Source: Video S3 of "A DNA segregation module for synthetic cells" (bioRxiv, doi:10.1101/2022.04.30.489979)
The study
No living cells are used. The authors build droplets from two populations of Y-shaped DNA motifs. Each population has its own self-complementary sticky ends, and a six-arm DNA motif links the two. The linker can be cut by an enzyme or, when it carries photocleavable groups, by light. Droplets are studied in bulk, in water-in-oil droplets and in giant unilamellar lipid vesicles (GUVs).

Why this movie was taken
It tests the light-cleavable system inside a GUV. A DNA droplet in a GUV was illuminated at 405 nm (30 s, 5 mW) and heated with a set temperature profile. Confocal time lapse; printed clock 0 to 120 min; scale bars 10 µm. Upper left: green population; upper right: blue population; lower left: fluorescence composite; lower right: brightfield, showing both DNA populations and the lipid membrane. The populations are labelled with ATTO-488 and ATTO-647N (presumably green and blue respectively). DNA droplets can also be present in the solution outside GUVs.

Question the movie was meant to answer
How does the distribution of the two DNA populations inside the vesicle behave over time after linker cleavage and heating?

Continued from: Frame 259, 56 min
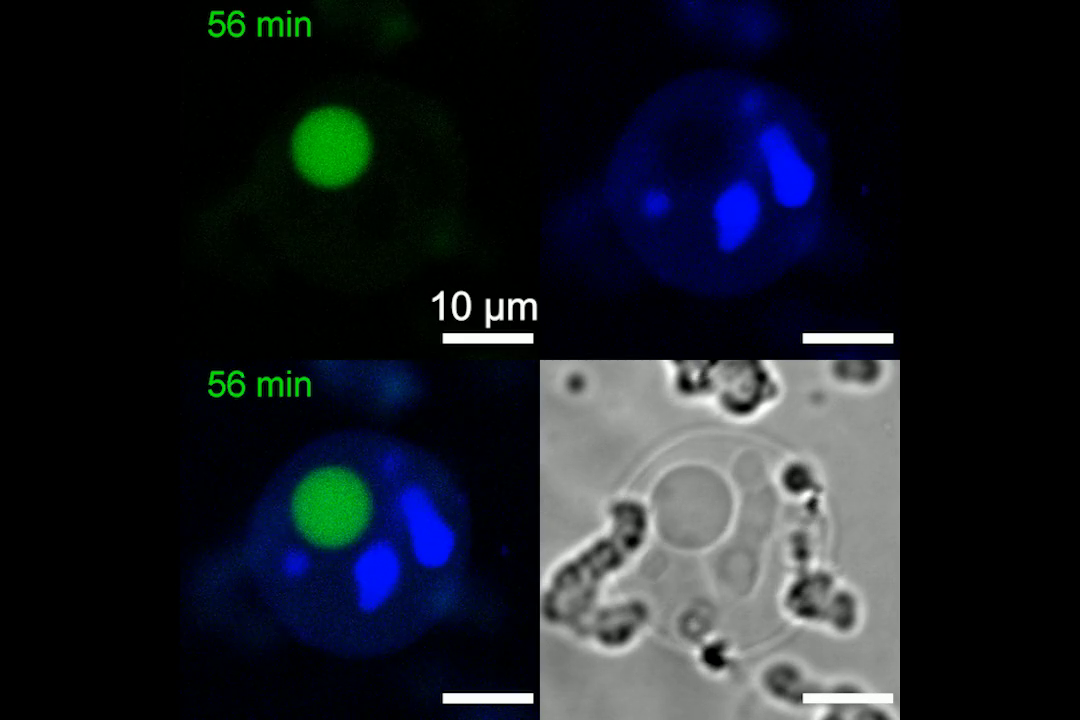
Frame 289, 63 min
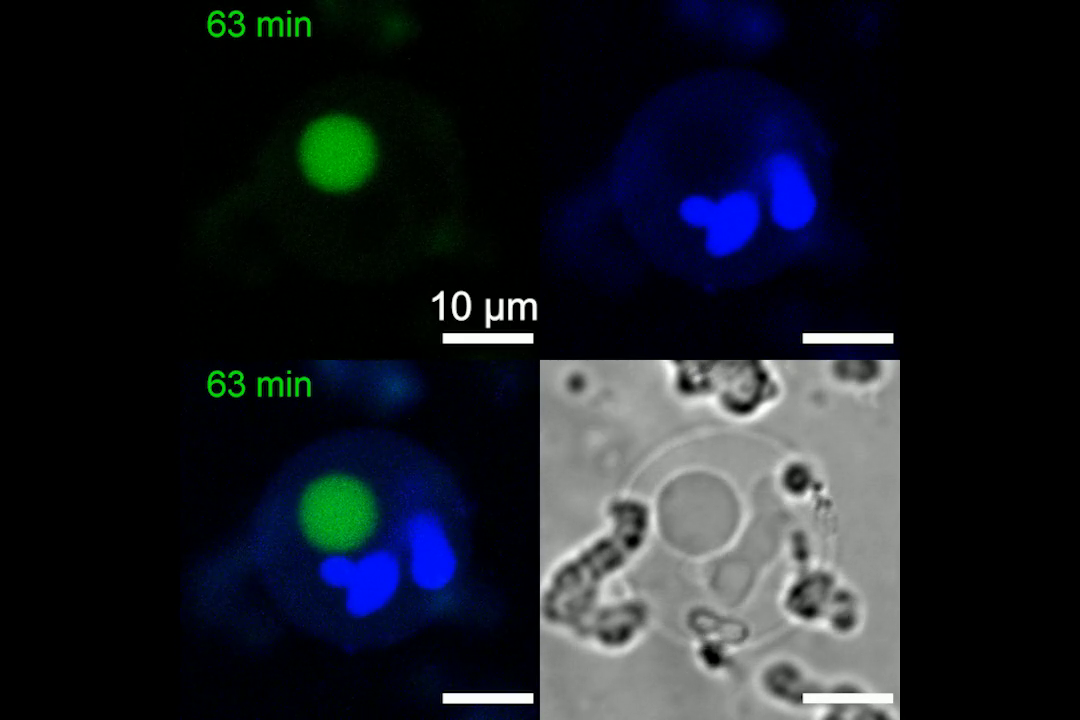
The ATTO-647N population gathers its last freely drifting condensate in view, showing that it still recognises its own kind while its network flows too slowly to round up. The small condensate, free and partly out of focus at 57 min, sits against the inner lobe by 58 min and stays with it through 63 min. The junction seems to broaden from about 60 min, but a clear notch remains. Sticky ends on the two surfaces have probably paired across the contact, with sluggish bond exchange delaying full coalescence, although some overlap in depth is possible.

The same condensate also lies beside the ATTO-488 droplet without mixing with it. The droplet stays round, about 9 µm wide and depleted in ATTO-647N, as expected without bridging linkers.

The faint patch near the membrane fades by 63 min and the outer lobe looks shorter. The aggregate has probably tilted out of the section, since the lumen does not brighten as dissolution would predict.

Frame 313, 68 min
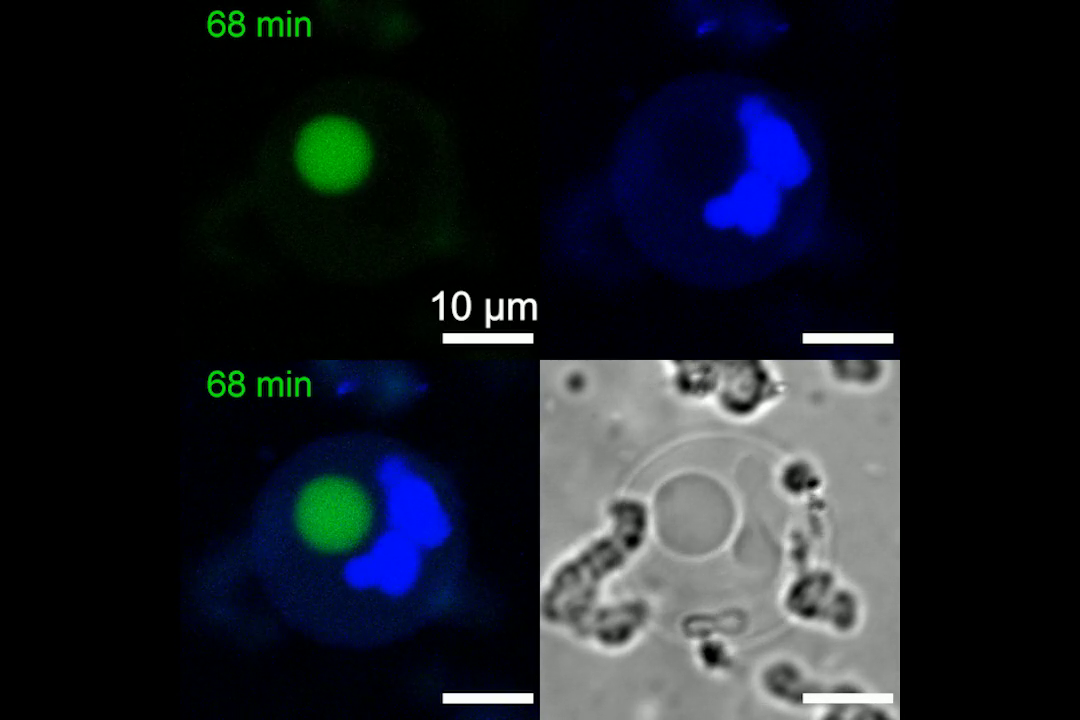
The ATTO-647N population now shows itself as one connected aggregate. Until 66 min two lobes sat a narrow gap apart, but by 68 min a continuous, in-focus body runs from the arm near the membrane through both lobes to the attached small condensate. The arm that had faded returns with the rest, so the aggregate has probably tilted or shifted into the optical section, bringing a hidden bridge into view. This supports the earlier reading that the lobes were joined in depth, although some closing of the gap by new contact between 66 and 68 min cannot be excluded.

The small condensate moves with the inner lobe and away from the ATTO-488 droplet, indicating real attachment to its own kind rather than mere overlap in depth. Notches persist at the junctions, as expected if sticky-end exchange is too slow for full rounding.

The ATTO-488 droplet stays round, about 9 µm wide and depleted in ATTO-647N, so the populations remain unmixed inside the intact vesicle.

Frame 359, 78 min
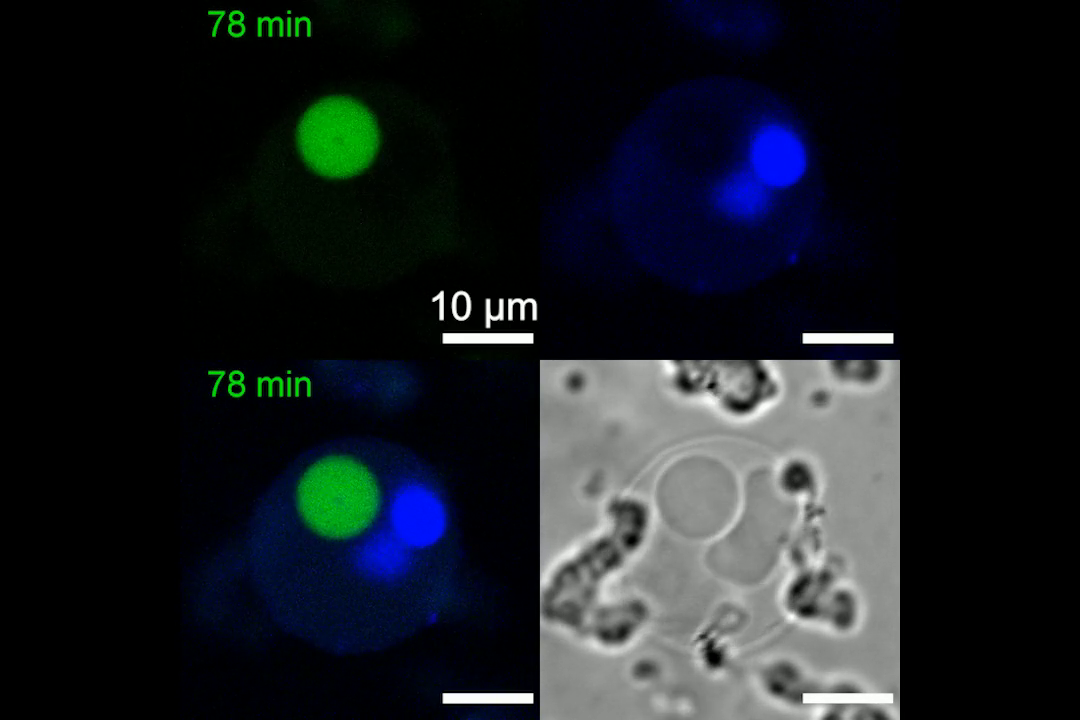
The ATTO-647N aggregate is relaxing toward a smoother, more compact body, so its network still behaves as a very slow liquid rather than a fully arrested gel. The attached small condensate, still a distinct knob at 71 min, becomes a blunt bulge on the inner lobe by 75 min, as expected if sticky ends keep exchanging partners while surface tension pulls the junction outward. By 78 min brightfield shows one continuous, smooth, bean-shaped outline. Bond exchange is therefore not too slow for rounding: it takes tens of minutes.

Part of the change is rotation. The arm near the membrane leaves focus by 69 min, and the inner lobe blurs from 76 min without the lumen brightening in ATTO-647N, so neither has visibly dissolved.

The ATTO-488 droplet remains round and roughly 9 µm wide. A tiny dim spot lies near its centre at 75 and 78 min, when the section cuts close to its equator. It may be a remnant of the old cavity that the section missed until now, or a new pocket; none was visible at 57 to 60 min in an almost equally wide section.

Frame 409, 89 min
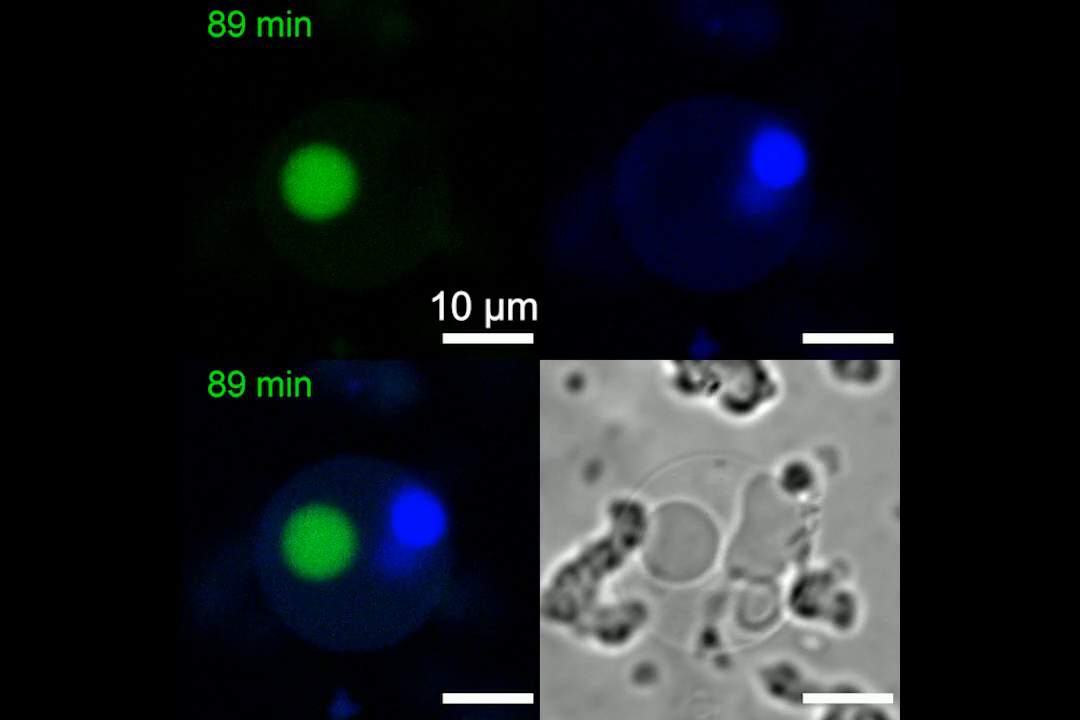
Sorting is nearly complete, and the two DNA phases move independently inside the vesicle. The ATTO-488 droplet drifts about 5 µm past the ATTO-647N aggregate, the last 2 µm between 87 and 89 min, without dragging a bridge. This adds to the evidence that, with linkers cut, no lasting bonds form between the populations. The droplet's central spot is clearest at 82 min, poor in ATTO-488 and rich in ATTO-647N, so a little of that population is probably trapped inside, perhaps left from the hollow stage. It then disappears as the droplet's section narrows and softens, probably a cut off the equator.

The ATTO-647N aggregate keeps one sharp lobe near the membrane. Its inner lobe fades while brightfield still shows a long body there, so it has probably tilted out of focus rather than dissolved.

An unlabelled looped structure near the vesicle's lower edge lengthens and reshapes, probably a flexible lipid tubule or small vesicle. The vesicle narrows from about 24 to 22 µm in the labelled lumen, and its brightfield outline narrows too while neighbouring clumps stay in focus. Water loss feeding surplus membrane into the loop is therefore plausible, though vertical movement of the vesicle could add to it.

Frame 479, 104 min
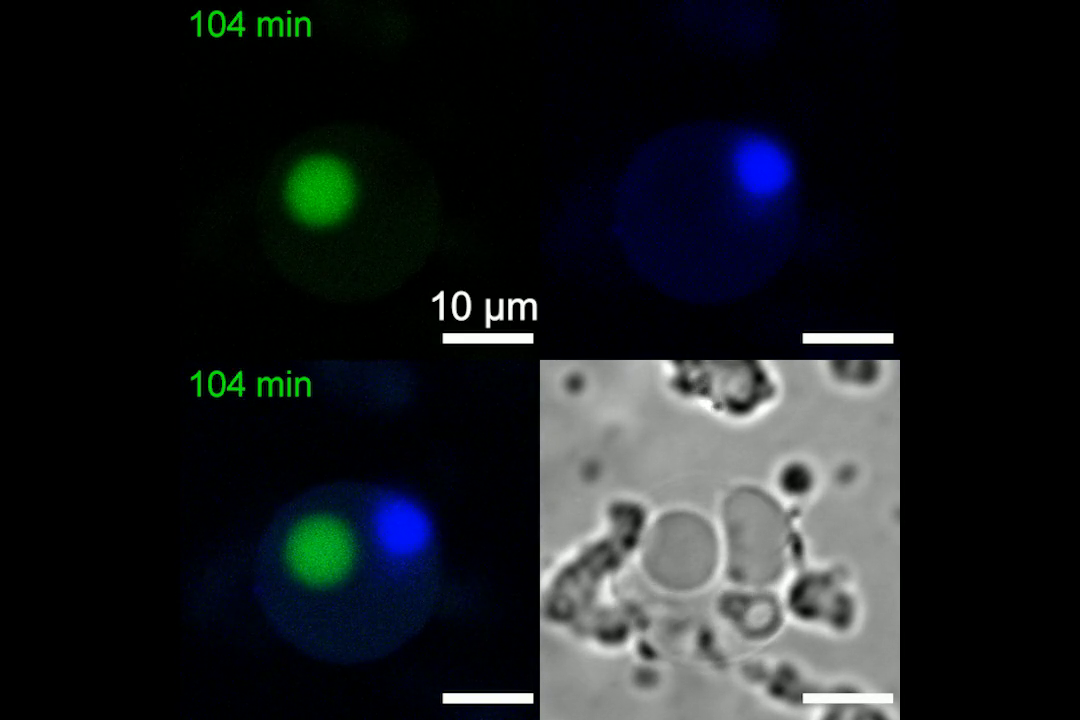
The ATTO-647N aggregate keeps rounding under its own surface tension, so its network still flows, slowly. In brightfield, the body that tapered toward one end at 89 min fills out from about 96 min and becomes a smooth capsule, roughly 11 by 7.5 µm, by 104 min. Only its lobe near the membrane is sharp in fluorescence, because the rest lies outside the section, so some of the change may be tilt.

The ATTO-488 droplet stays about 8.5 µm wide in brightfield and depleted in ATTO-647N. The two phases sit side by side without a bridge or mixing, as expected with cut linkers and self-pairing sticky ends.

The labelled lumen narrows again, from about 22 to 20.5 µm, mostly by 96 min, and the vesicle and both condensates shift together. Osmotic water loss is a likely part of this: the faint dissolved ATTO-488 in the lumen brightens slightly, and dissolved ATTO-647N nearly holds its level while the outside clumps fade. Extra ATTO-647N motifs would also be expected to join the condensate rather than brighten the lumen. A section away from the equator could still contribute. The unlabelled loop compacts into a ring by 99 min, probably reorganised lipid membrane.

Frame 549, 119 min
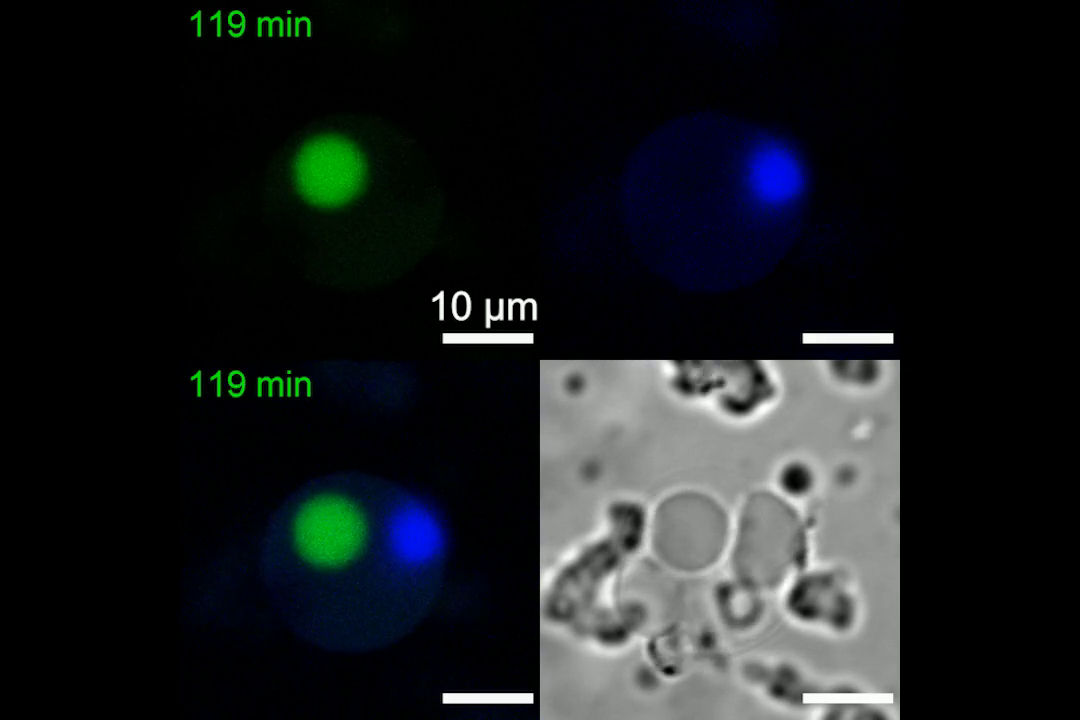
The two DNA populations have settled into a sorted state: one ATTO-488 droplet and one ATTO-647N aggregate side by side, each drifting a micrometre or two within the vesicle. No bridge or mixing appears even though they lie close together, as expected when self-pairing sticky ends are the only bonds left.

The ATTO-488 droplet's section widens and sharpens until about 115 min, then shrinks and softens by 118 to 119 min, while its brightfield width stays near 8 to 8.5 µm. This reversal points to vertical drift rather than growth, and supports the earlier reading of an off-equator cut. At its widest a faint central dim spot shows again.

The ATTO-647N body remains a capsule about 11 by 8 µm in brightfield, so rounding has become too slow to see clearly here, probably because cooling slows bond exchange.

The labelled lumen holds at about 20 µm, so no further water loss is evident. Faint ATTO-647N, and even fainter ATTO-488, still fill it, suggesting that some motifs remain dissolved and retained by the membrane.

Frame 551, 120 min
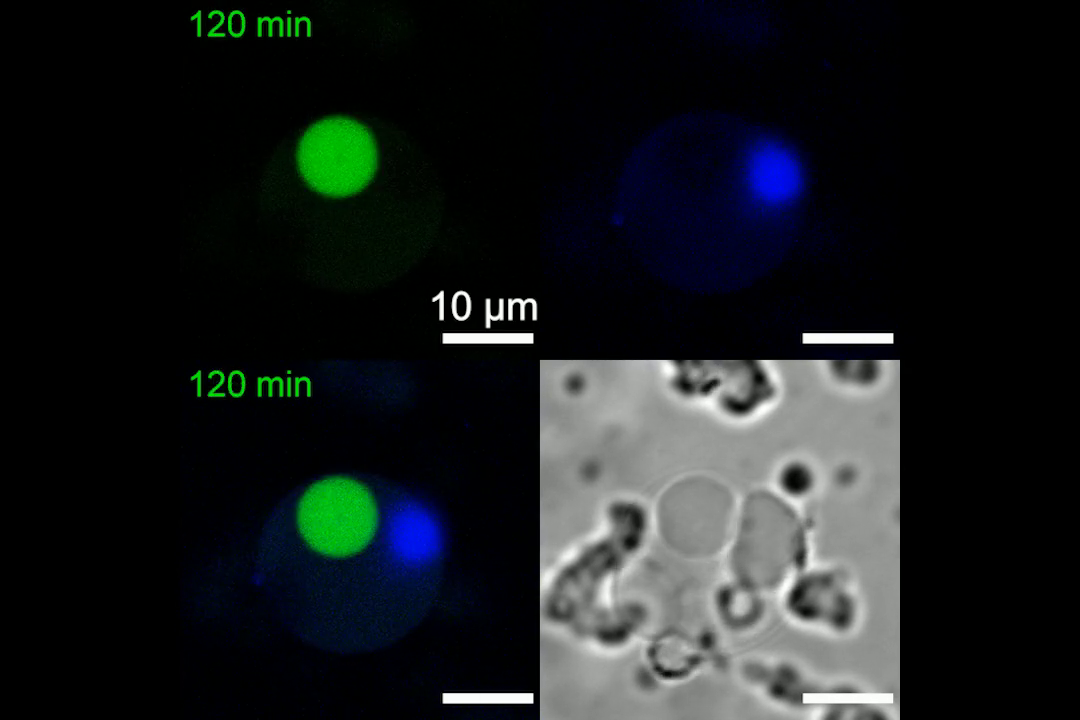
The sorted state holds to the end: the ATTO-488 droplet drifts about 2 µm, up to the membrane, while the ATTO-647N aggregate barely moves, so no lasting tether links the two phases. The droplet's section sharpens and widens from about 8 to 9 µm while its brightfield width barely changes, which fits a return toward its equator rather than growth. A tiny dim spot near its centre is visible again, slightly richer in ATTO-647N than its surroundings, so the small inclusion seen at 82 min probably persists and shows only when the section passes near the equator.

Apart from this spot the droplet remains depleted in ATTO-647N, and it stays nearly round even where it lies close to the aggregate, consistent with weak or no adhesion. A small ATTO-647N spot appears at the opposite membrane, beside the outside clumps; it could be DNA on either side of the membrane.

Overall, one mixed droplet has become two separate condensates inside the same vesicle. Linker cleavage probably allowed this and heating supplied the mobility, but this movie lacks an uncut control.

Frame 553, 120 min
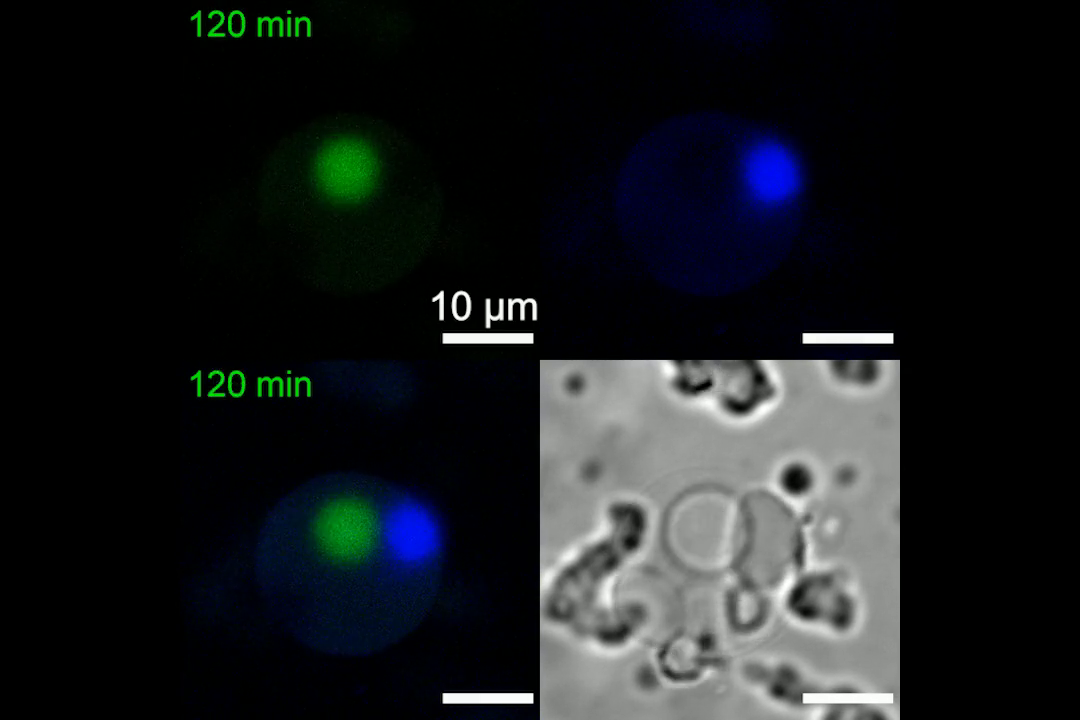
The sorted state persists as the ATTO-488 droplet moves back inward from the membrane by about 2 µm, so its approach there was not lasting adhesion. The clock still reads 120 min, so this is at most about a minute of drift. The droplet's section shrinks from about 9 to 7.5 µm and turns dim and soft-edged while its brightfield width stays near 9 µm, so it has probably moved vertically rather than lost DNA. Its central spot can no longer be judged.

In brightfield the droplet's outline now overlaps the edge of the ATTO-647N aggregate, probably because one lies partly above the other. Neither label enters the other body, so they stay unmixed despite this closeness. The aggregate barely moves.

The small ATTO-647N spot at the opposite membrane is gone, so it was a mobile or out-of-focus particle rather than a growing condensate. The unlabelled ring beside the aggregate lengthens, consistent with flexible lipid membrane.

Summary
Y-shaped DNA motifs bind their own kind through reversible sticky ends, and a six-arm linker holds the two populations in one droplet. At 0 min both labels filled a droplet about 10 µm wide. It swelled and lost some ATTO-647N motifs during the first 3 min. At 3 min, where the recording settings change, fine domains appeared throughout the droplet. By 4 to 5 min they had coarsened into an ATTO-488 shell around an ATTO-647N core. By 6 to 7 min the core matched the lumen in ATTO-647N, so those motifs had dissolved into a lumen enclosed by the membrane. The shell then closed into a nearly solid droplet by about 25 min. At 38 min, probably on cooling, ATTO-647N condensed throughout the lumen. These condensates joined into a branched aggregate by 46 min, which slowly smoothed into a capsule by 104 min. The two phases stayed separate to 120 min, apart from a tiny ATTO-647N-rich spot inside the ATTO-488 droplet. Cut linkers and warm, exchangeable bonds probably explain this.

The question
After illumination and heating, the populations redistribute from one mixed droplet into two separate condensates inside the same vesicle. They pass through a stage in which ATTO-488 stays condensed while ATTO-647N is dissolved. The movie shows this sequence clearly: mixed at 0 min, demixing at 3 to 5 min, ATTO-647N dissolved at 25 min, recondensed by 40 min, and separate at 56, 89 and 120 min. It answers the cause only partly. Linker state, light pulse and temperature are not displayed, and there is no uncut control. The clumps outside kept both labels through the same heating, and in Video S4 a vesicle that drifted in late, with an unbleached membrane, still held a mixed droplet. Both hint that heat alone does not sort the populations, but their light doses are unknown. A single optical section also limits volume estimates and contact details.

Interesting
1. Demixing made a transient hollow ATTO-488 capsule (about 5 to 25 min). Its rim may become ATTO-488-rich because ATTO-647N motifs escape fastest from the surface. The ATTO-647N-rich spot seen near the droplet's centre at 82 min could be a trapped remnant of the core. The capsule is clear, its mechanism and the remnant a guess. Varying heating rate and tracking both labels in 3D would test it.

2. The populations differ in stability and flow: ATTO-647N dissolved while most ATTO-488 did not, then took tens of minutes to round. Weaker sticky ends could explain the melting, and cooling the slow flow. But in the study's bulk movie at 55 °C (Video S1) ATTO-647N stays condensed, so sequence set, local temperature or dilution into the vesicle may decide. Rounding is also slower than the roughly 20 s per µm reported at 20 °C for Y-motifs with six-nucleotide ends (PMC10044877). The contrast is clear, the cause open. Melting curves, photobleaching recovery at set temperatures, and swapped dyes would test it.

3. The labelled lumen narrowed from about 25 to 20 µm while unlabelled loops reshaped near the membrane. Osmotic water loss could leave surplus lipid. Confidence is moderate: the brightfield outline narrowed too, neighbouring clumps stayed in focus, and dissolved ATTO-488 in the lumen brightened, but vertical movement of the vesicle could add to the narrowing. Z-stacks with a membrane dye and controlled osmolarity would test it.

